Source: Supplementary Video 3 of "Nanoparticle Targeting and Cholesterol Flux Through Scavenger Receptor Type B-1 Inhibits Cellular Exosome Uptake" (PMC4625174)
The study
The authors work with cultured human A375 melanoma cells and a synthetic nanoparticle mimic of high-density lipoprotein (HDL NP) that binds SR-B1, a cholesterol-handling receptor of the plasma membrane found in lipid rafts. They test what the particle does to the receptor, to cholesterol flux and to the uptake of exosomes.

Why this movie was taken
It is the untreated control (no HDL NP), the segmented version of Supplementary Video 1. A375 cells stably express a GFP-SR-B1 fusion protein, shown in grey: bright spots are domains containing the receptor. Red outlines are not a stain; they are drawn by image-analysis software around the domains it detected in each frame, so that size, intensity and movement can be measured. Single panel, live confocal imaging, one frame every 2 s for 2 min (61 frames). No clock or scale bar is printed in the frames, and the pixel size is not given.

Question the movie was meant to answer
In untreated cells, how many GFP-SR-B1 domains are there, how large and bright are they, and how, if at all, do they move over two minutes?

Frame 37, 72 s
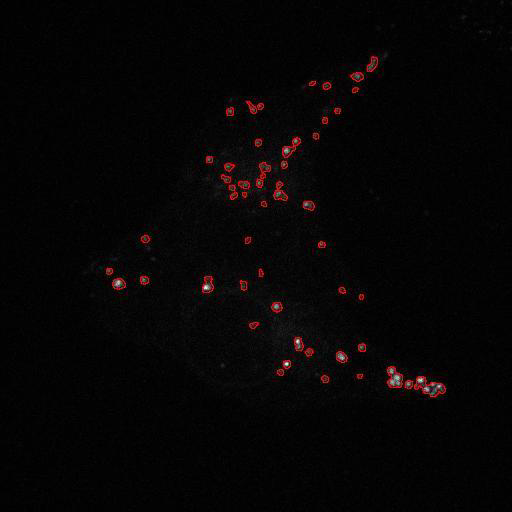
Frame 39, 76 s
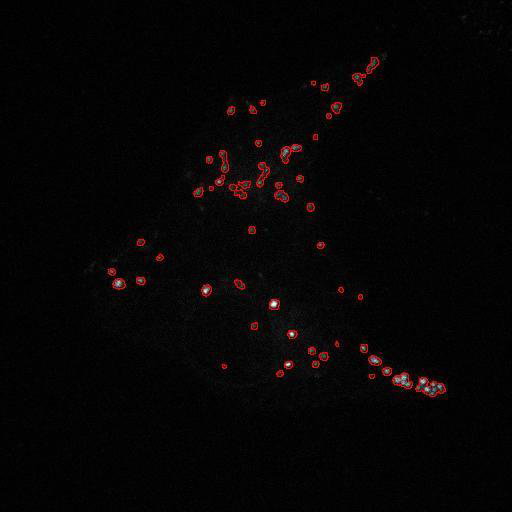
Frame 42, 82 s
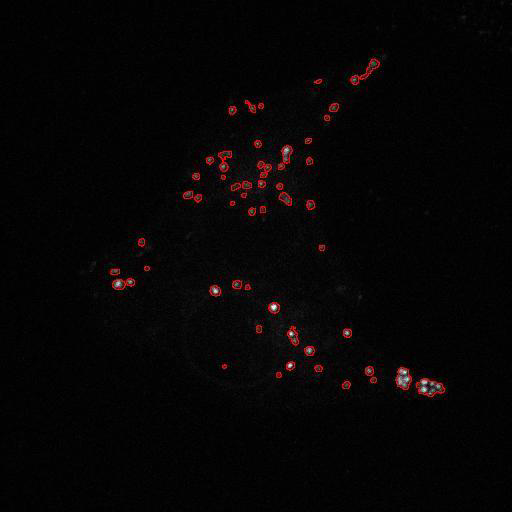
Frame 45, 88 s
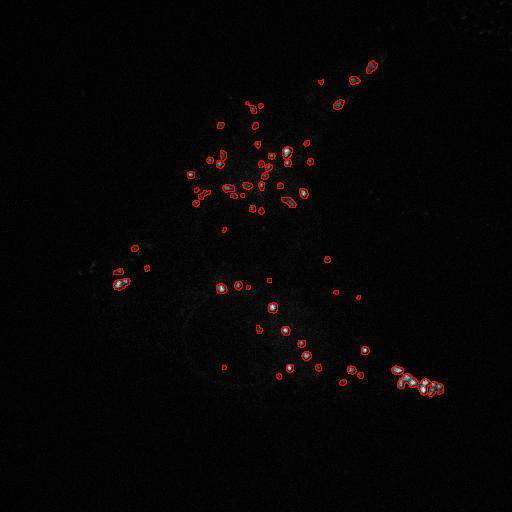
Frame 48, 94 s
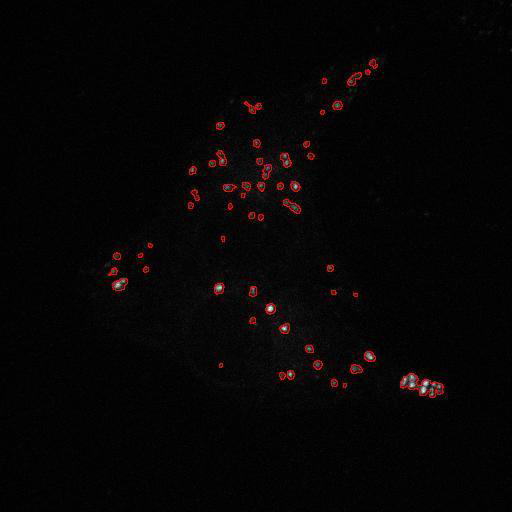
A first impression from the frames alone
A multi-body SR-B1 cluster moves tipward slowly as a group and repacks into the tip. The frames show the tip packed at 0 s, opening from about 36-40 s as an inner group stands clear, and closed again under one contour at 102 s. Between about 72 and 98 s the inner group, still several peaks, shifts tipward in small steps while its members stay together. The outer end of the tip hardly moves, and single carriers make much larger steps past the group. The notes follow individual carriers but do not describe this collective, roughly one-minute open-and-close cycle. Inference: docked endosomes may share a scaffold (actin, a membrane tether or a common track), or the process around them may shorten. It does not look like independent motor runs.

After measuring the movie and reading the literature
Three receptor spots briefly moved together
In one untreated melanoma cell, three neighbouring receptor-bearing spots near the tip of an extension moved about one micrometre together in about eight seconds, but other spots joined and left and the trio soon rearranged, so it was not one intact cluster opening and closing over a minute.

What cannot be settled comes first. This is one untreated cell with no membrane, actin, microtubule or organelle marker and no drug treatment, so why the spots moved together is untested.

The observation is half right. On the raw movie three touching SR-B1 spots at the base of a packed protrusion tip move tipward together at 72-78 s. Their centre shifts 6.8 px in 6 s while their mutual distances change by no more than about 1 px. A separate linker gives 8.5 px, roughly 1.1 um, over 70-78 s. The outermost spots hardly move; the innermost tip spot moves by about 4 px.

The larger story fails. The inner group was assembled from two groups at about 56-64 s. While the trio travels, one neighbour departs inward, a spot in the gap is collected, and a bright doublet comes and goes. By frame 41 one spacing has collapsed, and afterwards the spots form an arc. The gap is open at 40-52 s, bridged at 56 s, open again at 60-80 s and gone from 84 s. This is repeated exchange, not one cycle.

Is the joint motion more than coincidence? I counted strict triples as separate episodes: 2 in this cell over 8 s, against 0.23 when displacements are resampled from the same neighbourhood (p=0.02). But over 12 s it is 1 against 0.26 (p=0.24), and a looser 8 s criterion gives 3 against 1.62 (p=0.21), with no correction for about 18 settings. The exosome-treated movie has 1 episode (p=0.095) and the HDL NP movie none. The test can see such events: implanted coherent trios are found in 22, 23 and 16 of 25 trials in the untreated, exosome and HDL NP movies, independent trios in none. The HDL NP zero is therefore weak evidence. Neighbour steps correlate at 6-12 px in all three recordings over 2 s, but in the untreated cell this nearly vanishes over 6 s at the shortest distances.

Drift is slow and along y, and the tip, if anything, draws back by 2-4 px over the movie; neither produces a tipward step of 8 px in 8 s. A slow shortening may still help the tip look closed.

I favour a brief shared ride on a track or moving cytoskeleton, with chance coincidence next and a tether third. Fig. 3a draws single tracks of this cell; Figs 2 and S5 show stills; the passages I read do not mention groups. Cargo moving with its track is already proposed (PMC13015778), and tethered organelle clusters are known. What is left is one small, unexplained instance.

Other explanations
1. Independent motor runs in a crowd, coinciding by chance (about 25%). For: p=0.24 at 12 s and p=0.21 at the looser setting; one neighbour leaves inward in the same seconds. Against: p=0.02-0.03 in the strict 6 and 8 s counts.
2. Physical tether between docked organelles (about 15%). For: pair distances kept for 6 s. Against: neighbours detach singly and the trio deforms from frame 41. No marker tests it.
3. The process shortens or moves (about 5%). For: tip-end measures fall from 447 to 445 and from 443 to 439, the outer-spot centroid from 436.4 to 433.4, and the edge shifts in y with the drift. Against: these shifts are slow, and the tip moves back, opposite to the trio. A slow shortening could still help the tip look closed.
4. Stage drift, focus or segmentation (about 3%) for the trio's motion: drift is slow and in y; the motion is seen without contours. For the 'closed' look, merging outlines do contribute.
5. Member-by-member replacement (about 2% for the trio in frames 37-40). For the wider group exchange is seen.

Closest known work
NEAREST OPENED: PMC13015778 (passages read): hypothesis/review that cargo may co-migrate with moving microtubules when tethered. Same: neighbouring cargo can be displaced with its track. Differs: its case is the neuronal nucleus. Left as new: one episode of an SR-B1 trio near a melanoma protrusion tip, mechanism unknown. It cites Kulic et al. 2008, which I could not open, a lead only.
PMC5379943 (opened in part): Arl8b/PLEKHM1 clusters and tethers late endosomes and lysosomes; the clusters are perinuclear and less motile.
PMC12143387 (opened in part): HOPS holds autophagosome-lysosome clusters together in fly cells; no group runs in the passages read.
PMC6125338 (opened in part): vesicle motion and myosin II; close neighbours were excluded, so group motion was not tested.
Not opened, abstracts only: PMC6890474 and PMC9882315 (hitchhiking); PMC12227070 (recycling endosomes at the leading edge).

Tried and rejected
Single open-and-close cycle of one intact group: rejected (a check gap sequence; checks exchange). Cell-wide flow: long-range step correlation is about zero. Drift as cause: slow and in y. First null (3 detections against mean 0.15, 60 draws) is superseded by the episode null with 200 draws, two neighbourhood sizes and three lags. Automatic upper-edge crossing was unreliable at columns 345-355, so an unmoving outline is not claimed. Two scripts gave no numbers and were rerun in faster form (a check as 34; a check as 42). A further literature search on melanoma dendrites could not run.

